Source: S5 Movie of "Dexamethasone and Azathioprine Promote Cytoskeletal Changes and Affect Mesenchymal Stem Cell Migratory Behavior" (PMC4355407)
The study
The authors grow mesenchymal stem cells from human term chorionic membrane with azathioprine (AZA, 1 µM) or dexamethasone (10 µM), drugs used for inflammatory bowel disease, for 24 h or 7 days, and examine viability, shape, actin and migration.

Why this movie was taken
It is the vehicle control for AZA. Cells were cultured for 7 days in standard medium with the AZA solvent (0.5% DMSO) and no drug, then detached and replated on fibronectin-coated (2 µg/ml) glass-bottomed dishes for 1 h before imaging. Single panel of phase microscopy, 10x objective, no fluorescent marker. Coloured dots and lines are overlaid on some cells, apparently to track their positions; the paper does not explain the colours in the movie. One image every 10 min for 20 h; the printed clock runs from 01:00 to 21:00 (read as hours:minutes). No scale bar is visible. The caption cites Fig. 5E, but the text matches this movie to Fig. 7E.

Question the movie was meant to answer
How do cells exposed only to the AZA solvent behave over 20 h, and does the solvent itself affect their speed or path compared with untreated cells?

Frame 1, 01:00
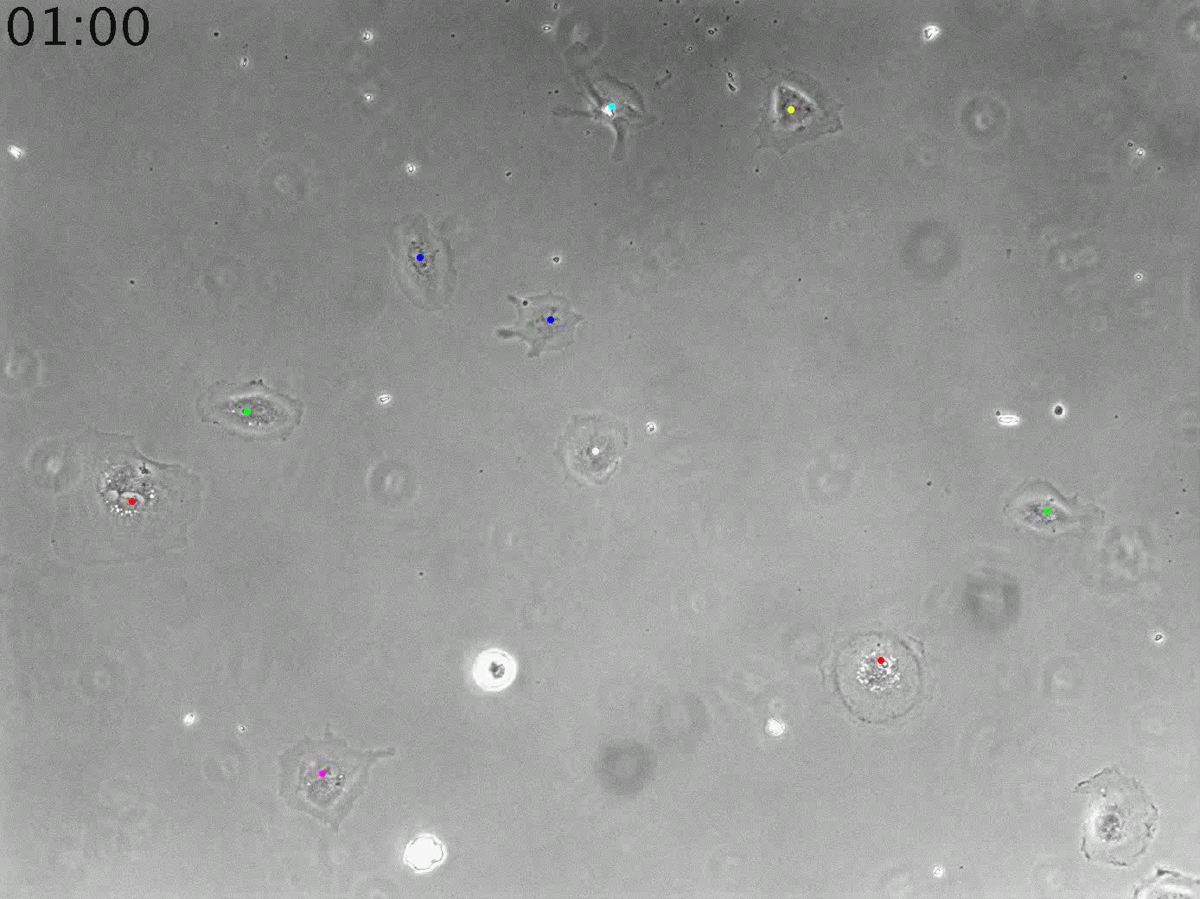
These chorionic mesenchymal stem cells are rebuilding their adhesion and shape after being detached, and most have already spread on the fibronectin. In mesenchymal cells generally, integrins such as α5β1 bind fibronectin and link it to actin. Arp2/3-driven actin growth then pushes out a thin lamella, while adhesions and myosin II pull the body forward and release the rear. A cell travels only once one side dominates as the front. With no drug present, the movie probes whether seven days in 0.5% DMSO alters that cycle, though judging speed or path against untreated cells needs their movie too.

At 01:00, presumably one hour after plating, the population is caught at mixed stages. Two cells remain round and phase-bright, so they are barely spread, or possibly dying. One tracked cell is a near-circular disc with a granular centre, as expected from spreading equally in all directions. Others are oval or angular, and a few carry short, blunt processes, so symmetry is already breaking, but few show a clear front and tail. The largest has a broad, thin lamella around a vesicle-rich centre. The cells lie mostly well apart, so early movement should reflect each cell's own polarity rather than contact with neighbours. One still frame cannot show migration.

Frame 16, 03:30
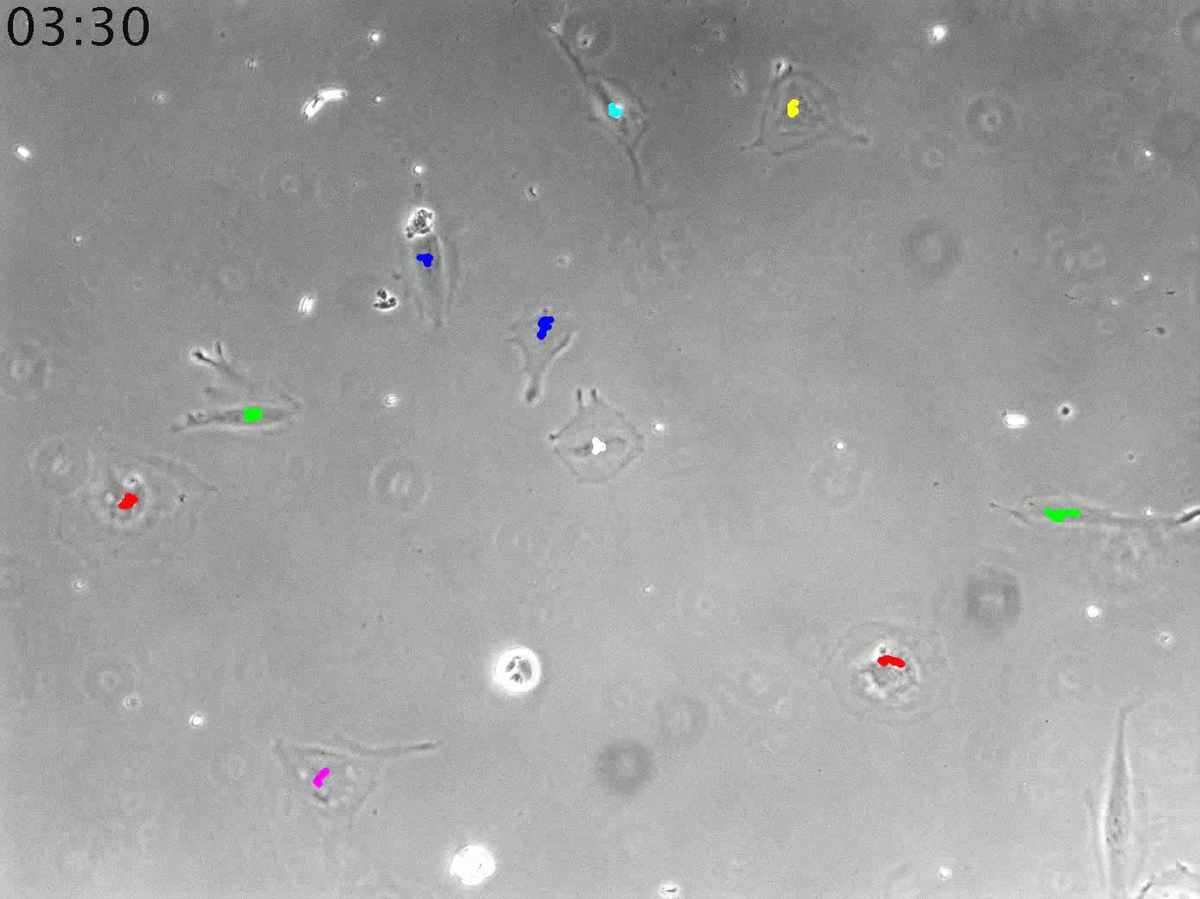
Most of these cells have now broken symmetry, but they are reshaping much more than they are travelling: the tracks stay shorter than a cell length. The small round disc beside the centre becomes angular, and the broad cell near the lower edge narrows into a long spindle by about 02:40. The cell at the far side draws out opposite processes, one much longer. Actomyosin tension, with microtubules supporting the extensions, probably turns even spreading into these elongated shapes.

Polarity is not yet settled. The oval cell beside the largest one sends out a side arm that forks by 02:20, then shortens and bends by 03:30, while its body stays put. The small central cell above the disc replaces a lateral process with one at a different angle. Competing protrusions probably pull against each other, limiting net movement.

The two broadest cells remain flat, and both round cells are still unspread, making death or failed attachment more likely than slow spreading. DMSO-exposed cells can therefore polarise; whether speed is altered remains open.

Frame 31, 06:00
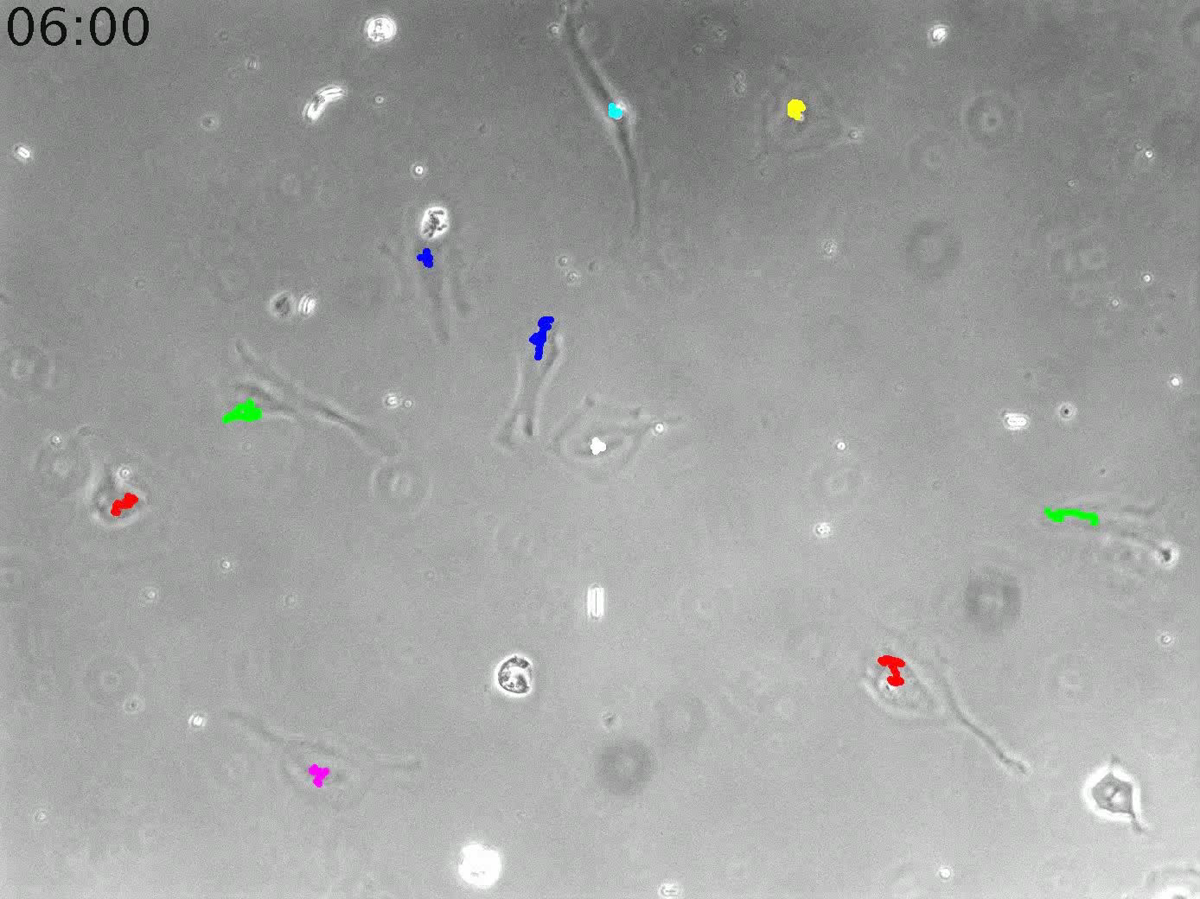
Most of these cells are settling onto a long axis, but opposite ends still pull against each other, so reshaping outpaces travel. The oval cell with the forked arm shows a polarity switch. Its arms broaden into a ruffled polygon by 04:40, then a process grows from the opposite side from 05:10, leaving a bipolar cell by 06:00. Probably protrusive Rac activity shifted sides while myosin II withdrew the losing arms. The small central cell edges toward its widening lower end, whereas the long cell near the upper edge lengthens both ways with its body almost fixed.

One of the two broad cells now breaks symmetry with a long process. The largest keeps a wide, faint lamella around a compact centre and stays in place.

The untracked lower-edge spindle shortens from about 04:50, draws in its margins and rounds into a phase-bright body by 05:30, still tethered by thin processes. The tethers and the compact pale bar in its centre fit entry into mitosis better than detachment, though no chromosome label confirms it. One unspread round cell abruptly loses brightness between 04:00 and 04:20, probably through membrane rupture, strengthening the case for death.

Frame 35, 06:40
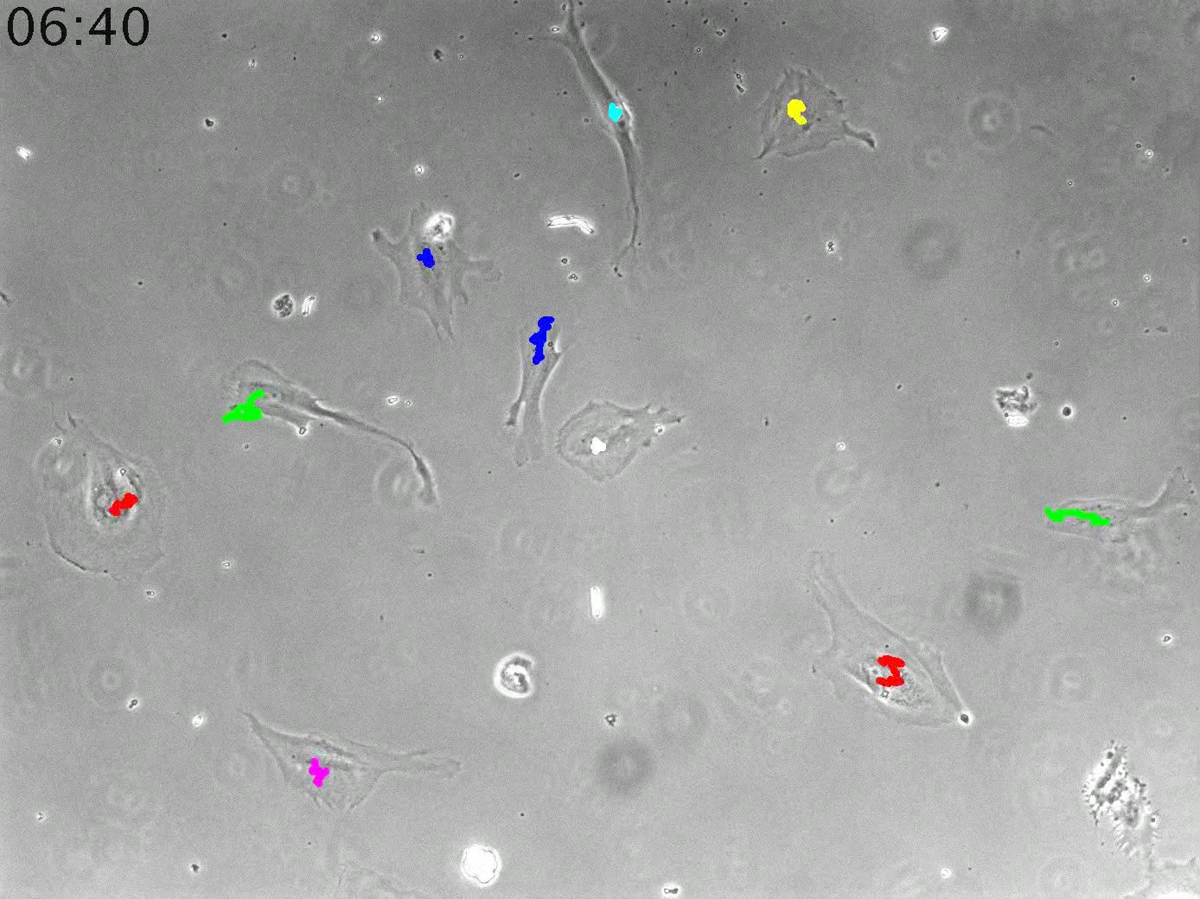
One cell is dividing while others still switch fronts. The rounded cell near the lower edge keeps its compact form and central bar until 06:20. By 06:30 it is elongated, with two dark masses separated by a pale line, and by 06:40 it is a blebbing, flattening pair. This order most likely shows chromosome separation and cytokinesis, with the blebs reflecting cortical contraction as the cell leaves mitosis, rather than apoptosis.

The broad cell that had extended a long process withdraws it to a short, bright-tipped stub, while the opposite side spreads as a wide tapering lamella. Its body barely shifts, so this looks like re-polarisation before travel, probably myosin II retracting the old arm as Rac-Arp2/3 growth takes over opposite. The formerly fork-armed oval cell lengthens its new process while its body edges that way, and the far-side cell moves toward its branching process.

Sharper focus from 06:20 makes the broad lamella of the largest cell plain again, so that cell is still widely spread.

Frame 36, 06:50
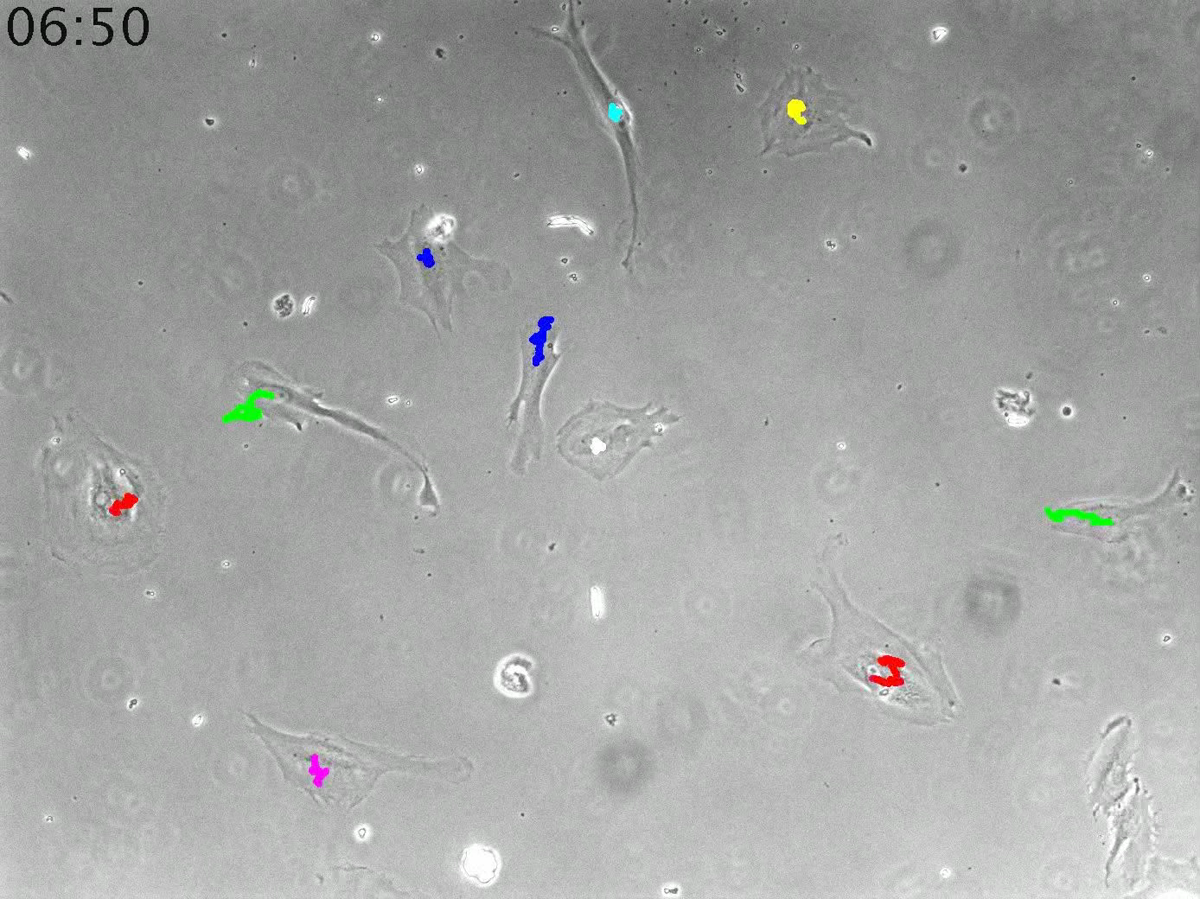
The daughters of the lower-edge division are respreading. The blebbing pair of 06:40 has become two elongated, flattened bodies lying end to end within ten minutes. The upper one already has a smooth, thin margin, while the lower still carries small beads along its edge. Tethered rounding, the two separated masses at 06:30, blebbing and rapid flattening together fit mitosis followed by cytokinesis. In dividing cells generally, cortical myosin drives blebbing around cytokinesis, then integrin adhesions re-form and Rac-driven lamellae flatten the daughters. Without a chromosome label this stays an inference, but a strong one, and it suggests that DMSO-exposed cells can still proliferate.

The re-polarising broad cell loses its bright-tipped stub, leaving a dark granule inside a flattened rear, probably as the retracted arm is absorbed. Its opposite side now bears a narrowed arm and a separate ruffling side lobe, so its new front is still contested. Other cells change little.

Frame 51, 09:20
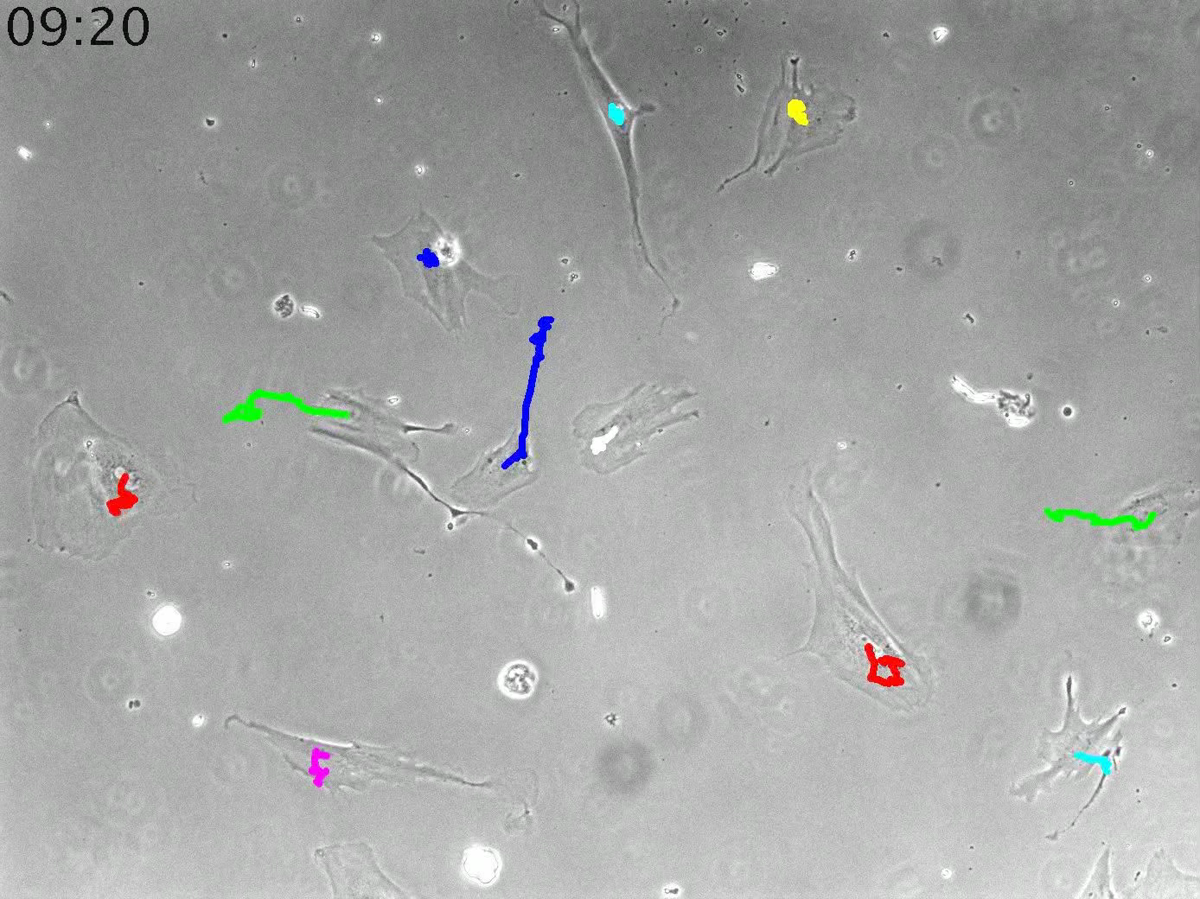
The cells are beginning to convert polarity into travel, most clearly in the central cell. Between 07:20 and 08:00 it advances about half its stretched length behind a spreading fan, while its rear narrows and shortens. Probably Rac-driven growth now dominates one end and myosin II retracts the other. It then slows and, as its lamella reaches a neighbour's long process by 09:00, turns toward that side. Contact may have redirected it, though the slowing came first.

That neighbour, the formerly fork-armed cell, advances behind its lengthening process. One branch thins into beads left behind by 08:00, so its adhesions probably outlasted its link to the body. By 09:20 the cell has two diverging arms, so its front is contested again.

The presumed daughters separate: a thin strand, probably an intercellular bridge, still joins them at 07:50 and is gone soon after. One is tracked from 07:00 and becomes many-armed; the other moves toward the field edge. The re-polarising broad cell loses its side lobe and keeps one long arm, but its body has only started to follow.

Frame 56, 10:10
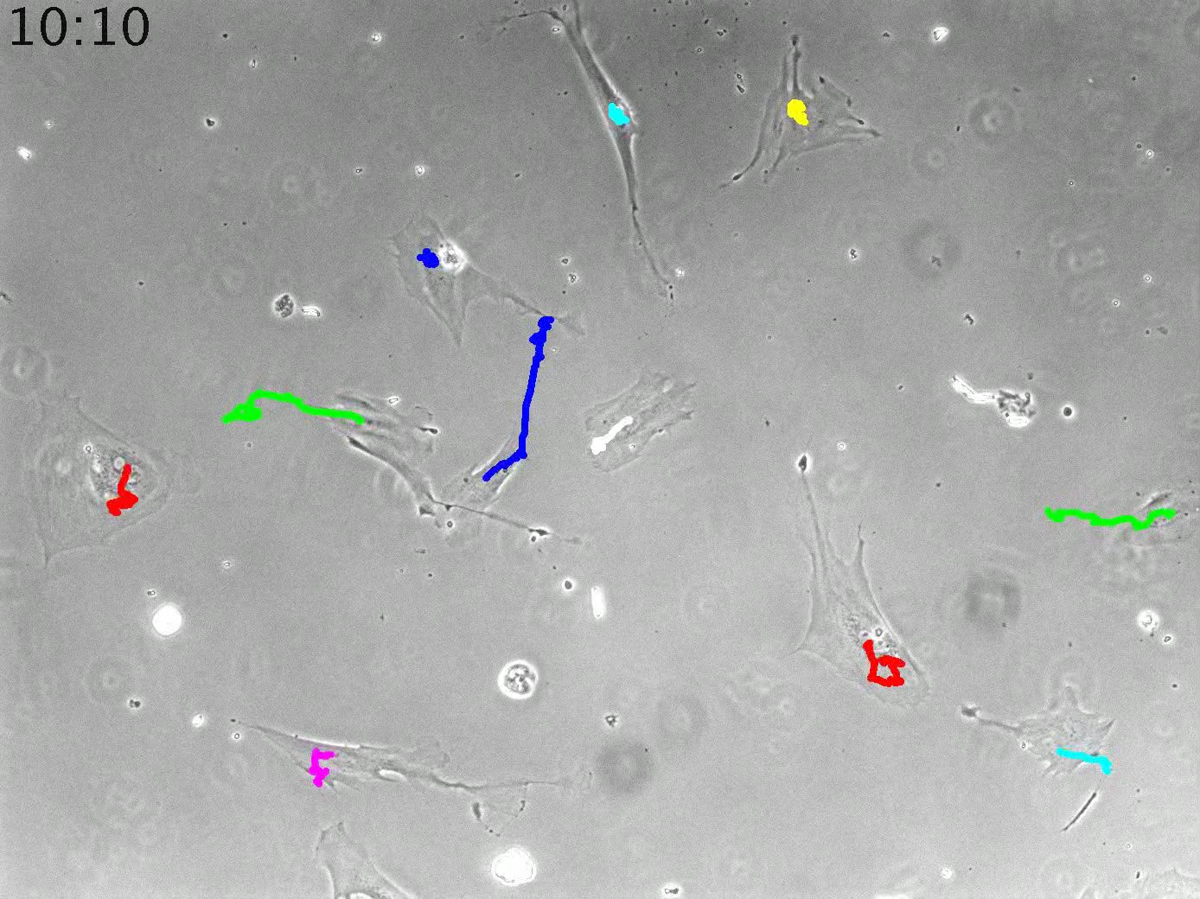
These cells are still trading one protrusion for another, and the broad cell's single arm has lost its dominance. The long arm loses its spread tip from 09:30, thins, and condenses into a dark knob by 10:00, while a small lamella beside it lengthens into a second arm. Both arms lie on the same side, so Rac-Arp2/3 growth probably shifted to the flank as the old tip lost adhesion and contracted. The cell keeps its new polarity, but without one stable tip its body follows only slowly.

The many-armed daughter creeps away from its trailing process, which persists as a detached rod by 10:10, probably because its adhesions held while the connecting membrane broke. An arm opposite now lengthens. The formerly fork-armed cell abandons its beaded tip and regrows along a new angle.

The central cell only creeps and narrows against that neighbour's arm, so its fast run was brief. The cell near the upper edge resorbs its side branch without moving.

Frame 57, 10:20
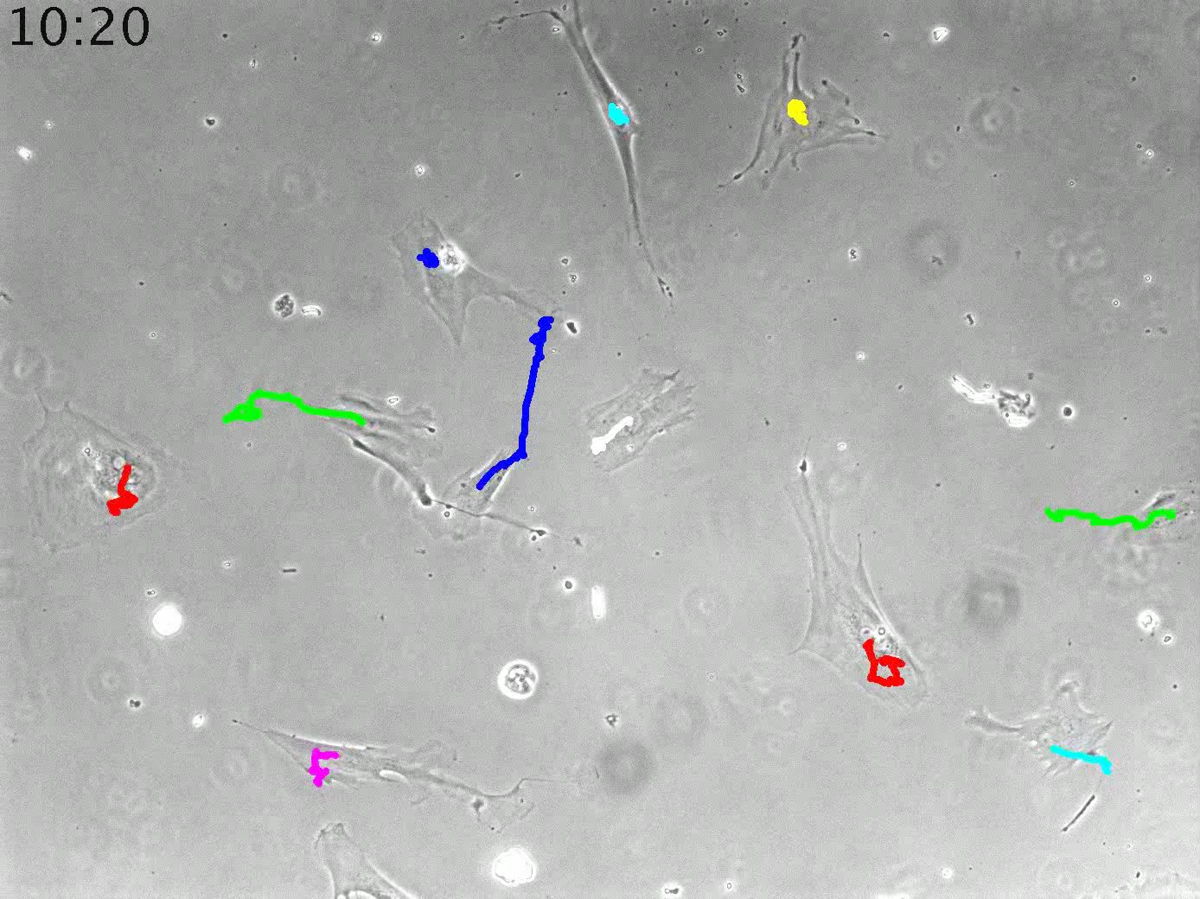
The central cell is pushing its front past its neighbour's arm, so that contact is not a lasting barrier. Its thin, ruffled lamella now fans out beyond the arm, while its body creeps after it. Probably Rac-Arp2/3 growth has found free fibronectin on the far side, with the lamella slipping under or over the thin process; phase images cannot show which. This weakens my earlier suggestion that contact was holding the cell back.

The neighbour pulls in the small tag at its arm's bend, leaving a dark, rounded knob joined to the beaded tip only by a fine strand. Myosin-driven retraction while the distal adhesion still holds would explain this, though tugging by the crossing cell could contribute.

The cell above them shortens its long process, leaving a dark bead just beyond the tip. The many-armed daughter's knobbed arm flattens at its end, probably by respreading. Most bodies barely move.

